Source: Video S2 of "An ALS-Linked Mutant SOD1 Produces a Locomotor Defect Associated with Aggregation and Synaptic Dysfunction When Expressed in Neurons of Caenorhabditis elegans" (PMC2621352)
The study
The authors make stable transgenic worms that express human SOD1, either wild-type or the ALS-associated mutant G85R, from the pan-neuronal snb-1 (synaptobrevin) promoter. They compare the movement, neurons and synapses of these animals.

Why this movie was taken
It illustrates the swimming (thrashing) behaviour of one representative G85R hermaphrodite at the L4 stage, placed in M9 buffer. By the caption and file order this is the G85R animal; the wild-type SOD1 control is in a separate file, Video S3. The SOD1 here is described as G85R, without the YFP tag used in other lines. It is a single view in plain transmitted light; the yellow-green tint is not described as a marker, and no fluorescence is reported. In the study's counting assay, body bends were counted for 1 min after 1 min of adaptation at 20°C; whether this recording followed that timing is not stated. The file has 300 frames; frame interval and scale are not given.

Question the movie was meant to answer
How does a worm expressing G85R SOD1 in its neurons move in liquid: how often, how far and with which parts of the body does it bend?

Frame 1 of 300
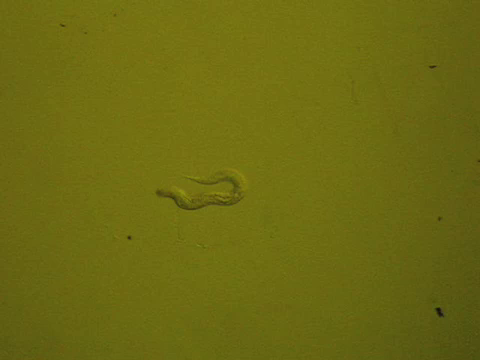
The animal is an L4 hermaphrodite whose swimming depends on motor circuits in its nerve cords. In other work, cholinergic motor neurons excite body-wall muscle on one side while driving GABAergic neurons that relax the opposite side. Alternating dorsal and ventral contraction bends the body, stretch feedback helps pass the bend along it, and the pressurised cuticle gives the muscles something to pull against. In liquid, healthy worms typically thrash in shallow C-shaped bends, roughly one to two full cycles per second. Here every neuron should carry human G85R SOD1, a mutant prone to misfold and aggregate. Because the snb-1 promoter targets neurons rather than muscle, weak thrashing would most simply point to faulty neural drive or synaptic release, though the movie cannot locate the defect.

The worm now holds a strongly uneven posture. Its posterior half folds back in a hairpin, bringing the tapering tail near the blunt head, while a smaller kink sits behind the head and the midbody between them is fairly straight. The muscles can therefore still shorten strongly, at least locally, but this is not one smooth C. One frame cannot say whether this is a passing phase of a stroke or a held coil; later frames must show whether bends alternate and travel.

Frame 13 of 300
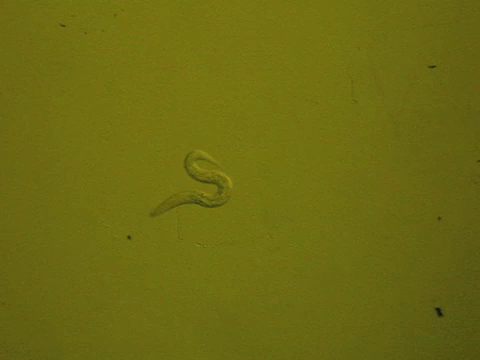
The worm is passing bends from tail toward head, so its body forms a deep S rather than reversing as a single C-shaped thrash. The deep midbody bend never changes side, but its apex moves headward, from about 55% to 48% of the way from head to tail. Behind it, the tail curls the opposite way, and this bend starts near the tip and enlarges forward until the tip doubles back alongside the body. A fresh opposite bend behind a headward-moving one fits backward-type drive (A-type motor neurons, in other work), and opposite contractions in neighbouring regions show that excitation still reaches both muscle sides posteriorly.

The head moves faster. It swings first toward the folded tail, then away, returns nearly straight and turns away again, so neck muscles on both sides can still shorten, but these swings do not pass into the midbody. Head-to-tail coordination may therefore be poor. However, with no frame interval, this could still be an ordinary reversal, during which the head is not leading the wave.

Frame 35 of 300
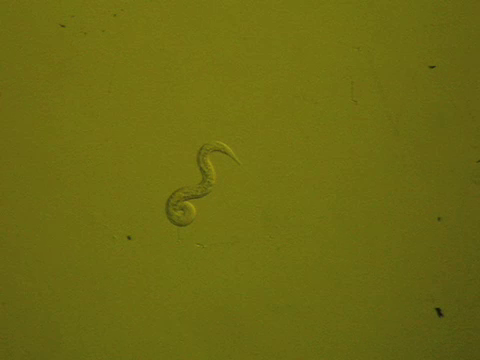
The worm's wave appears to turn round here: bends travel headward until about frame 26, then tailward as the head and neck wind into a tight coil instead of swinging back for the next stroke. At first the backward pattern continues, with the tail hairpin unfolding to a hook by about frame 18 and the midbody bend creeping headward. The head sweeps over by about frame 20, its hook opens slightly at frame 26 and recloses by 28, and then it winds into a loop with the head inside. From about frame 30 the midbody bend opens and its apex retreats toward the tail, as forward-type drive (B-type motor neurons, in other work) would produce, so the midbody is not locked.

Muscle force and bend propagation therefore remain. Probably the switch to the opposite side is delayed at the head, through prolonged excitation or weak inhibition. A normal escape sequence could look similar, because a long reversal often ends in a deep omega turn as forward movement restarts (PMC3614513), and the ventral side cannot be identified here.

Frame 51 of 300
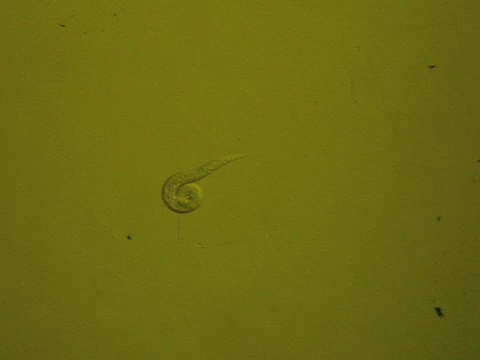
The worm is still winding its front end in one direction. Same-side contraction keeps spreading tailward, so more of the body is drawn into a tightening spiral, and no opposing bend emerges from the head. Over the same interval the tail hook opens steadily and the opposite bend ahead of it flattens, leaving the posterior nearly straight by frame 48. The hook shifts toward the tip as it opens, which fits a weakening tailward wave, but the elastic cuticle straightening relaxed muscle could look much the same.

Recruitment along the body therefore works better than alternation. The rhythm seems to be stalled at the head, where the next stroke should start, although small head movements inside the coil would be hidden. In other work, worms with reduced acetylcholine signalling also coil, so weak drive to the opposing muscles is as plausible as the excess excitation or poor inhibition I suggested. The spiral now exceeds a simple omega bend, making an ordinary turn less likely, but a brief coiling bout remains possible.

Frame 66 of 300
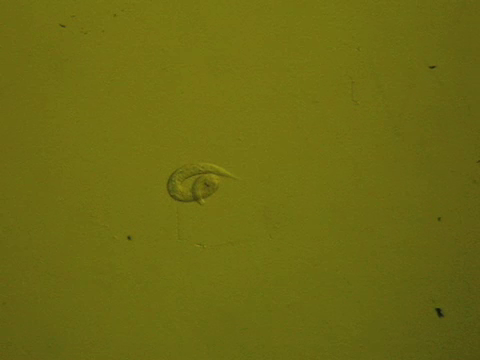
The worm is now bending from head to tail toward the same side, so one-sided contraction dominates almost the whole body and there is still no counter-stroke. The tail, nearly straight before, curves round toward the coil. That bend appears near the tail by frame 53, while the part ahead of it is still fairly straight, and the two have merged into one arch by about frame 59. It may be a late tailward wave or separate local excitation; the coil's edge does not simply advance.

The head is not frozen. From about frame 56 the neck crosses the body, and by frame 66 the head tip pokes out past it as the tight spiral loosens into an overlapping loop. Anterior muscle is therefore probably relaxing or shifting its contraction, which softens my view of a stalled head rhythm. An opposing bend is not yet evident, so the tip may simply be sliding forward along its curve. The worm gains little ground, as one-sided bending yields little thrust.

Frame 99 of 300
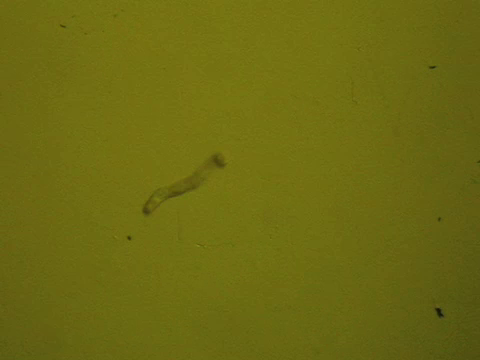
The worm finally releases its coil, but it also rolls or tips out of the viewing plane, so opposing muscle contraction cannot be separated cleanly from rotation. The coil barely changes until about frame 71, apart from the head tip drawing back behind the body. It then narrows into a compact fold by frame 83, while a blunt end, probably the head, pokes past the body at frames 79–81 and again at 88–92. The tail whips out first, at frame 93, and the body extends rapidly after it, with the front end swinging clear last, by about frame 98.

The span between its visible ends now exceeds that of the coil, so the body has truly opened at least partly, apparently from the tail. However, it looks short, with dark, blunt ends, probably because the ends curve along the light path; its apparent straightness is therefore unreliable. The one-sided contraction is thus prolonged but reversible, which argues against permanently locked muscle. Active drive to the opposing muscles, or relaxation plus elastic recoil of the cuticle, could open it. No regular alternating strokes are visible here, though bends towards or away from the viewer could be missed.

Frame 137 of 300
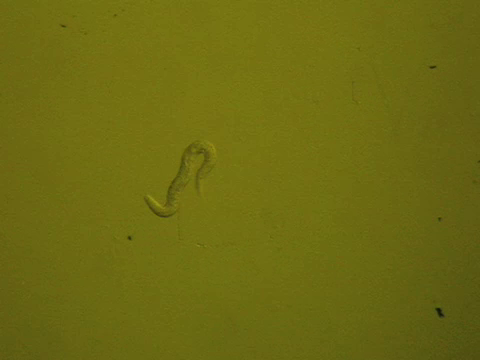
The worm has tipped back into view, and its posterior now clearly switches sides while its bends travel headward: the opposing muscles can still be driven in turn. As the body uncurls by frame 118 it settles into an S with a nearly straight head, and until frame 124 the bends only creep headward. Then the tapering tail flips to the opposite curvature over frames 124–126, and the head swings into a hook a few frames later, by frame 131; both end bends deepen by frame 137.

The tail bend takes in more body in front of it, so its apex shifts headward. The older bend ahead of it also moves headward, from about two-thirds of the way along the body to near its middle, flattening as it goes. This fits backward-type drive along much of the body, the pattern seen before the first coil. The head's hook deepens a slight bend already present on that side, so it may be partly the end of the same wave, although its speed suggests some local head drive.

Neuromuscular transmission is therefore not lost. The weakness is more likely in timing and coordination, since a pause followed by deep end bends makes no single C-shaped thrash.

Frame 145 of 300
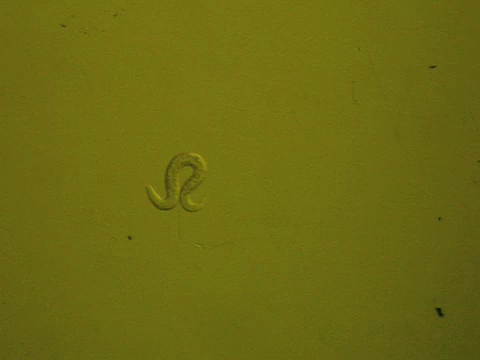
The worm's posterior is now producing alternating bends that travel headward. Muscles on the side opposite the posterior arch contract at the tail tip from about frame 138, and by frame 144 they have curled it into a hook. Meanwhile the older arch takes in midbody and its apex moves away from the tail. A fresh, opposite bend behind a headward-moving one strengthens the case for backward-type drive (A-type motor neurons, in other work), and shows that posterior switching can follow fairly soon after the previous bend.

The head swings faster but does not complete a counter-stroke. Its hook opens until the head is nearly straight at frames 140–141, while the neck stays bent, then closes again on the same side by frame 144. Anterior muscles therefore relax and recontract, or are briefly opposed, without reversing the neck bend. With three alternating bends packed into an omega-like shape, the worm spends its effort on deep local curvature and gains little ground; probably head and tail rhythms remain poorly coordinated.

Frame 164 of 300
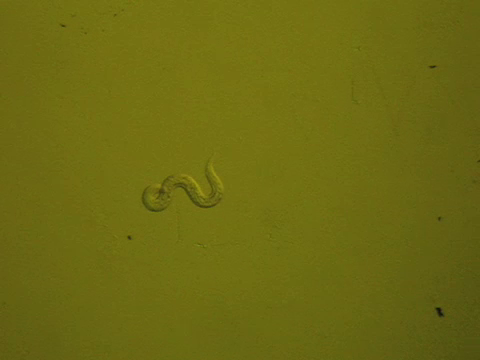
The worm is now sending a more continuous series of alternating bends headward, so the backward-type pattern spans most of its body. The posterior hook tightens until about frame 151, then becomes a broader bend whose apex lies farther from the tail tip. Ahead of it, the midbody arch becomes shallower and lies closer to the head. By frame 164 the tail tip starts curving the other way, suggesting that the next bend is beginning.

The head straightens by frame 148, stays extended until about frame 155, then winds rapidly into a coil on its original side. This again lacks a full counter-stroke, but the neck bend may simply be reaching the head as the last part of the wave, which weakens my claim that head and tail rhythms are poorly coordinated. Stronger local excitation of the anterior muscles is the alternative.

Muscle drive and alternation are evidently preserved here, but the several short, deep bends resemble crawling more than C-shaped thrashing, and the worm moves little.

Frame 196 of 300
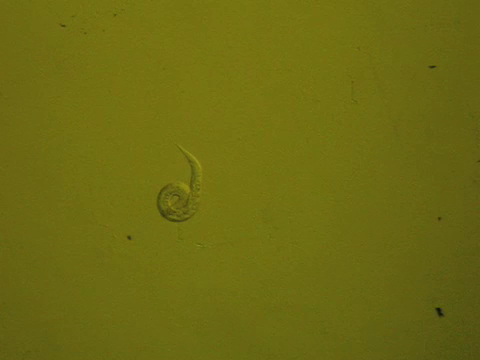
The worm's wave now appears to switch from headward to tailward, and one-sided contraction takes over again. The new opposite curl at its tail tip is evident at frame 169 but gone by 175, so the bend I thought was starting never develops. Meanwhile the midbody arch, the only large bend on the other side, flattens and disappears by about 180. The posterior bend then shifts toward the tail and opens, while the anterior coil draws in more of the body without a counter-stroke from the head.

This repeats the sequence of the first coil, in which a headward wave also gave way to tailward winding, making an isolated coiling bout less likely. The coil winds the opposite way round in view, but the worm tipped over in between, so the same muscle side may or may not be involved. Probably drive passes from backward-type to forward-type motor circuits while the head fails to switch sides, so one bend spreads tailward unopposed. A reversal followed by a deep omega turn, normal in other work (PMC3614513), remains an alternative, though this spiral is tighter. The rearrangement is quick until frame 180, then slow, so side switches are infrequent.

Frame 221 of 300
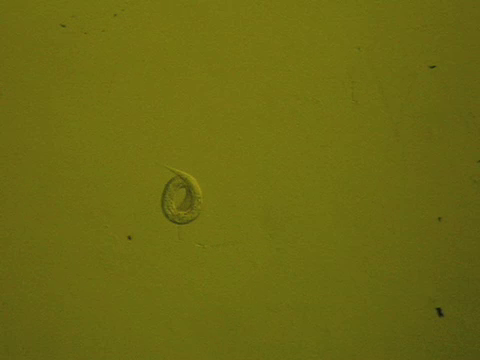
The worm completes a second one-sided coil, and its anterior muscles then begin to let go without a visible counter-stroke. The posterior curves steadily toward the coil: the straighter stretch ahead of the tail joins the bend by about frame 209, and by frame 221 the tail base lies across the loop, leaving only the tapering tip projecting. This is gradual, whereas the head keeps moving inside the coil. The inner curl loosens around frames 196–199, when what is probably the head tip briefly pokes past the outer edge, and tightens again by about frame 205. From about frame 213 it opens over a few frames into an oval ring, with the front end apparently lying along its inner side.

The same order, posterior recruitment followed by anterior loosening, occurred in the first coil. Probably a prolonged same-side contraction passes tailward while excitation at the head waxes and wanes, so bend propagation works but the opposing bend fails to start. Passive recoil of the cuticle could loosen the head just as well as weak opposing drive, and overlap hides the head's curvature. The worm hardly moves away, as expected without alternation.

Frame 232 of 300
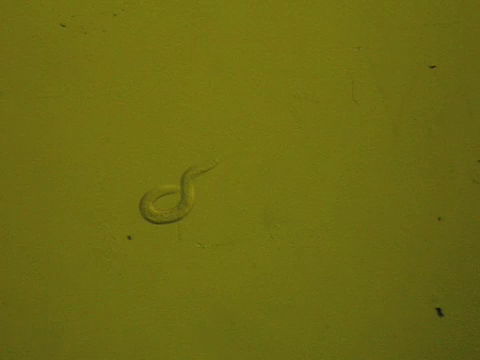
The worm breaks its second coil from the tail end, and this time the release includes real contraction on the opposite side. Little changes until frame 227, except that the head tip slides across the loop and pokes past the body, as it did in the first coil. From frame 228 the tail whips outward, straightens by about frame 230 and curves the other way by frame 232. The anterior and midbody keep their original curvature, but their ring widens and the head tip is lost behind the posterior.

Elastic recoil could straighten the tail but should not carry it into the opposite curvature, so posterior motor neurons probably switched muscle sides, perhaps helped by water drag. The first coil's release was obscured by tipping; this one is clearer.

An opposing bend starting at the tail while the head makes no visible counter-stroke fits a return to backward-type drive, though headward travel is not yet shown. Switching is therefore preserved but late, and appears easier at the tail than at the head.

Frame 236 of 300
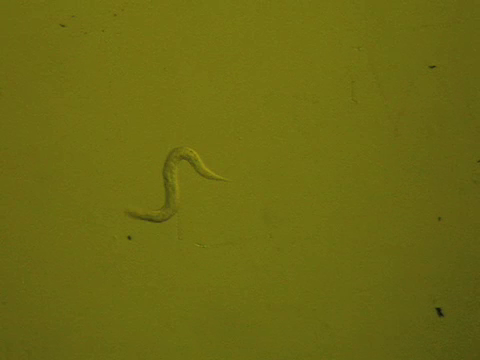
The worm is completing its uncoiling with a bend that now clearly travels headward, which supports the return to backward-type drive I could only suggest before. The opposing tail bend deepens and takes in more of the posterior, so its apex lies farther from the tail tip by frame 236. The old one-sided curvature gives way ahead of it: the midbody straightens, leaving a separate bend nearer the head. Posterior motor neurons are therefore probably recruiting the opposing muscles in sequence, rather than the cuticle simply springing back.

The anterior end opens in bursts. The head comes free of the ring by frame 233, the front remains a hook through frame 235, then swings outward by frame 236. It keeps a shallower bend on its original side, so relaxation or recoil could explain this; a true head counter-stroke is still missing. Release is fast once begun, so the low stroke rate probably reflects delayed switching more than slow muscle.

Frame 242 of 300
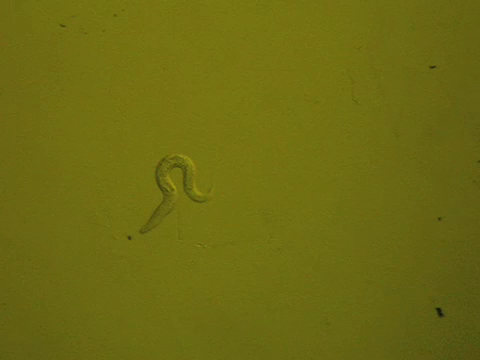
The worm's posterior has switched muscle sides again, so a second bend now follows the one that opened the coil. The tail tip begins curving the other way around frames 238–239 and forms a clear hook by frame 242. Ahead of it, the previous bend deepens into a narrow arch that takes in more midbody. This fresh, opposite bend behind a headward-growing one strengthens the case for backward-type drive, and it comes far sooner than any switch during the coil. My idea of delayed switching therefore fits mainly the coiled state and the head; the posterior can alternate promptly.

The neck keeps bending to its original side and even sharpens slightly until frame 240, then the front end swings out abruptly by frame 241. It straightens without crossing over, so relaxation remains as likely as opposing drive. The worm again packs three alternating bends along its body, as after its first coil, and gains little ground. Probably the same coil-then-reverse program is repeating.

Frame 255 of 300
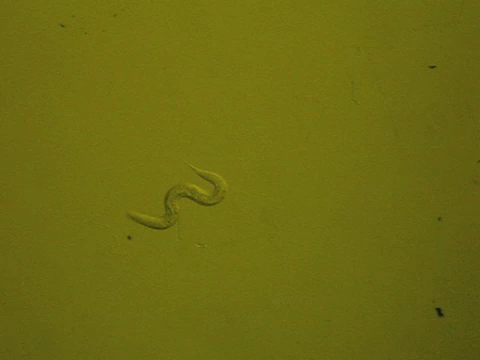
The worm continues its backward-type wave: the posterior bend takes in more of the body and its apex moves away from the tail tip. The tail curls tightly back against the body by frame 249. Its last part then unfolds from about frame 253, leaving a slight opposite curve near the tip at frame 255. Meanwhile the midbody arch shallows and lies closer to the head. Posterior motor neurons are therefore probably still switching muscle sides in order, although the new tail curve could fade, as it did after frame 169.

The head runs on a faster rhythm. It bends by frame 246, straightens by 249 and bends again by 251, deepening by 255, always toward its original coiling side. Two swings during one posterior bend favour local head drive over my frame 164 idea that the wave simply arrives there. The opposing muscles may be only weakly recruited. The sequence resembles the one before the second coil, but no new coil has formed.

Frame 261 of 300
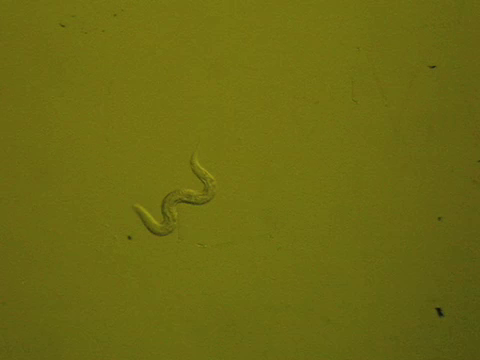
The worm's posterior is beginning another alternate bend, so muscles on the side opposite the posterior hook are probably being recruited from the tail forward. The slight tail curve at frame 255 has not faded. It takes in more of the tapering tail as the tip swings outward, and by frames 260–261 the tail points away from the body, giving a shallow curve opposite to the bend ahead of it. That older bend opens from a hook to a broader angle. The change is gradual and fits continuing backward-type drive, although relaxation of the old bend could contribute. The new curve has outlasted the one that vanished after frame 169.

The head keeps its faster rhythm: it lowers at frame 257, rises at 258, lowers again at 259, then folds sharply toward its original side by 261. This supports local head drive, but the neck still does not cross over. The midbody arch barely shifts, so the worm again gains little ground.

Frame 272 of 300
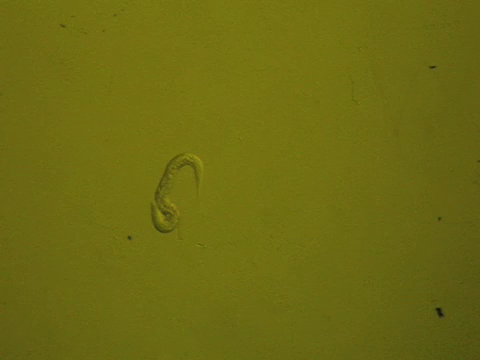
The worm's posterior makes a full switch to the opposite side, so the small tail curve I saw starting becomes a major bend. By frame 265 the tail tip has turned outward, and by 268 it forms a hook that takes in progressively more body ahead of it. Meanwhile the older posterior bend flattens, and it is nearly gone by frame 270. The new bend then joins the midbody arch, which already curved to the same side, into one broad arch by frame 272. Headward recruitment at the tail fits backward-type drive. The older bend also shifts headward, by about a tenth of the body length, but loses most of its depth on the way, so relaxation of its own muscles probably contributes.

This differs from the run-up to the second coil, when the side favoured by the head took over; here the opposing side wins the posterior. The head opens by frames 267–268 and folds tightly again by 272. Its tip seems to flare slightly outward, perhaps weak opposing drive, but the neck never reverses. The worm remains almost in place.

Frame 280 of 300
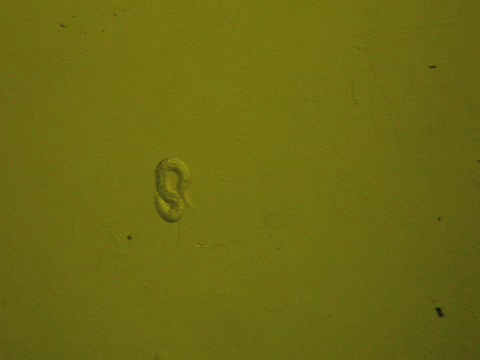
The worm's posterior is switching sides once more, so a new bend opposes the broad arch only a few frames after that arch formed. From about frame 275 the tail tip flares outward. By frame 280 more of the tapering tail has joined it, curving to the side the head favours. Ahead of it, the arch tightens and draws the posterior in beside the neck, most rapidly between frames 277 and 279, while its apex comes to lie farther from the tail tip. This headward shift strengthens the case for backward-type drive, which the fading of the previous bend had left uncertain. Water drag on the thin tip as the arch closes could exaggerate the flare.

The head stays folded to its original side: its tip tucks in by frame 273 and emerges again by 277, a small local movement without a counter-stroke. Posterior alternation therefore continues, probably with separate head drive, but the opposing deep bends fold the body up almost in place.

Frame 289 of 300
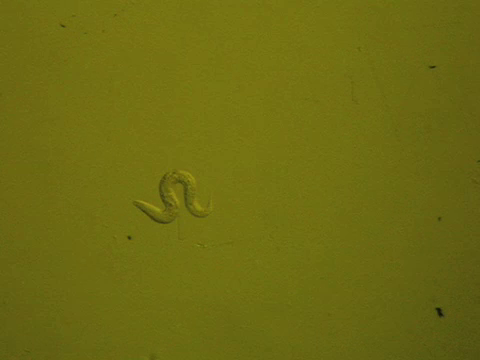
The worm unfolds as its posterior goes on to complete the side switch I saw starting. The tail reaches outward by frame 283, then curves progressively into a hook by frame 289, opposite to the arch ahead of it. Because this bend keeps growing while the arch opens, water drag from the closing arch no longer explains it well; active recruitment of muscle from the tail forward, as in backward-type drive, is more likely. The arch widens and its limbs separate, partly through relaxation.

The head moves faster, whipping out of its fold around frame 283 and extending by 285. Its tip flares slightly the other way in frames 285–287, a hint of weak opposing drive, but it is straight again by 289 and the neck keeps its original bend. Anterior muscles therefore release quickly, yet no full head counter-stroke follows. Three alternating bends again share the body, and the worm stays almost in place.

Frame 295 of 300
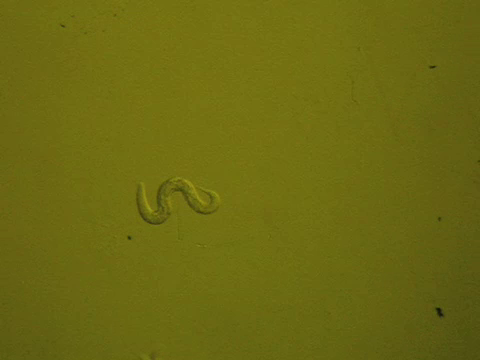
The worm's posterior completes the bend that began at the tail. Muscles on the side the head favours keep contracting until the hook doubles back, and by frames 293–295 the tapering tail lies alongside the body with its tip near the midbody arch. The bend now takes in more body and its apex lies farther from the tip, while the arch ahead opens on its tailward side. This continued headward recruitment fits backward-type drive.

The head acts faster. It folds to its original side within about two frames, closing most at 291–292, then eases open slightly and stays hooked. The faint opposite flare I noted at frames 285–287 therefore did not develop into a counter-stroke. Rapid folding shows that anterior muscles can still be driven quickly, so the impairment is probably in switching sides rather than in contraction speed. The posture recalls that of frame 249, which did not lead to a coil, and the worm again gains little ground.

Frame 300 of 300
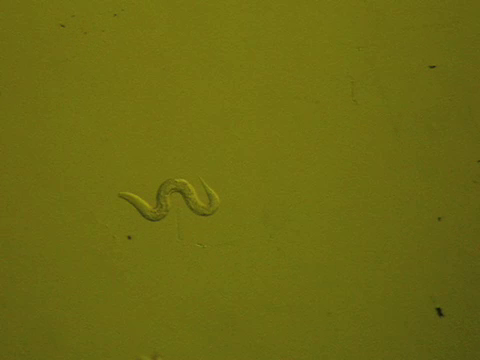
The worm is releasing both end bends at once, while the middle of its body keeps its curvature. The tapering tail peels away from the midbody arch from about frame 296 and points outward by 298. As at frames 253–261, this may begin the next posterior switch, but the tail is only nearly straight, so relaxation and recoil could suffice. The head opens steadily rather than whipping out, and by frame 300 its tip curves slightly opposite to the neck. Weak opposing drive at the head is therefore plausible, but the neck still has not reversed.

Across the movie, this animal makes deep, local bends and two prolonged coils rather than repeated C-shaped thrashes, and it gains little ground. Muscles can contract strongly and the posterior can alternate, so the likeliest fault is neural timing and side-switching, especially anteriorly. That fits a neuronal effect of G85R SOD1, but one animal without a timescale or control cannot establish the bend rate, the cause or a synaptic site.

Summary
The worm swims by alternately contracting dorsal and ventral body-wall muscle; in other work, cholinergic motor neurons excite one side while GABAergic neurons relax the other. In this animal, whose neurons should carry G85R SOD1, that alternation is uneven. Bends first travel headward (frames 1–26). The wave then turns tailward, and to about frame 66 the anterior winds into a coil that recruits body tailward; it releases by frame 99 as the worm tips out of plane. From frames 118 to 164 opposite bends arise at the tail and travel headward. A second coil builds from about frame 164 to 221, after the wave again turns tailward, and opens from the tail at frames 228–236. Posterior bends then alternate until the end, while the head folds and straightens on one side without the neck reversing. Muscle therefore contracts strongly and quickly, and bends propagate. The likeliest weakness is neural timing and side-switching, especially anteriorly, although passive recoil and the tipping limit that reading.

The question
The movie answers partly. This worm bends irregularly: quick changes are separated by two prolonged coils (about frames 24–93 and 164–232), and its posterior makes only about six or seven side switches, a count made uncertain by overlap and tipping. The wild-type SOD1 control (Video S3) makes about 29 full cycles in its 300 frames, one every 10 or so, without coiling. If both were filmed at the same rate, that is roughly 57 bends against seven. G85R bends are deep and local, often 150–250° each, from hooks and hairpins to full rings (frame 221), often three at once (frames 145, 242, 261, 300); the control swings through one broad bend, rarely above 150°, passing from its free end, probably the head, toward the other. Head and tail bend most actively here; the midbody follows more slowly. Little ground is gained, but the control also stays put, one end fixed, so this is not evidence of a defect. Bends per minute cannot be given without a frame interval, and one animal of each kind cannot show that G85R causes the difference.

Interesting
First, from frame 137 the neck never reverses, while the posterior alternates (frames 228–289). Head motor circuits may be biased toward one side. The first coil winds the other way in view, but the worm tipped in between, so the side may be the same. I am fairly sure of the pattern, but not of its cause or whether that side is ventral. Calcium imaging of head motor neurons and muscle, with the vulva marking the ventral side, would test this in many worms.

Second, headward bends come before and after both coils, suggesting repeated switching between backward and forward circuits. An exaggerated reversal and omega turn could explain it, since long reversals normally often end that way (PMC3614513). Coiling with poor thrashing also occurs in worms expressing human TDP-43 in neurons (PMC10163325), so it need not be specific to SOD1. Confidence is moderate, from two coils. Imaging AVA and AVB interneurons, or silencing each, would test this.

Third, the head swings twice during one posterior bend (frames 246–255), suggesting separate rhythm generators. Confidence is low to moderate because this bout is short. Curvature maps from timed recordings of many G85R and wild-type SOD1 worms would show whether the rhythms are uncoupled in the mutant.

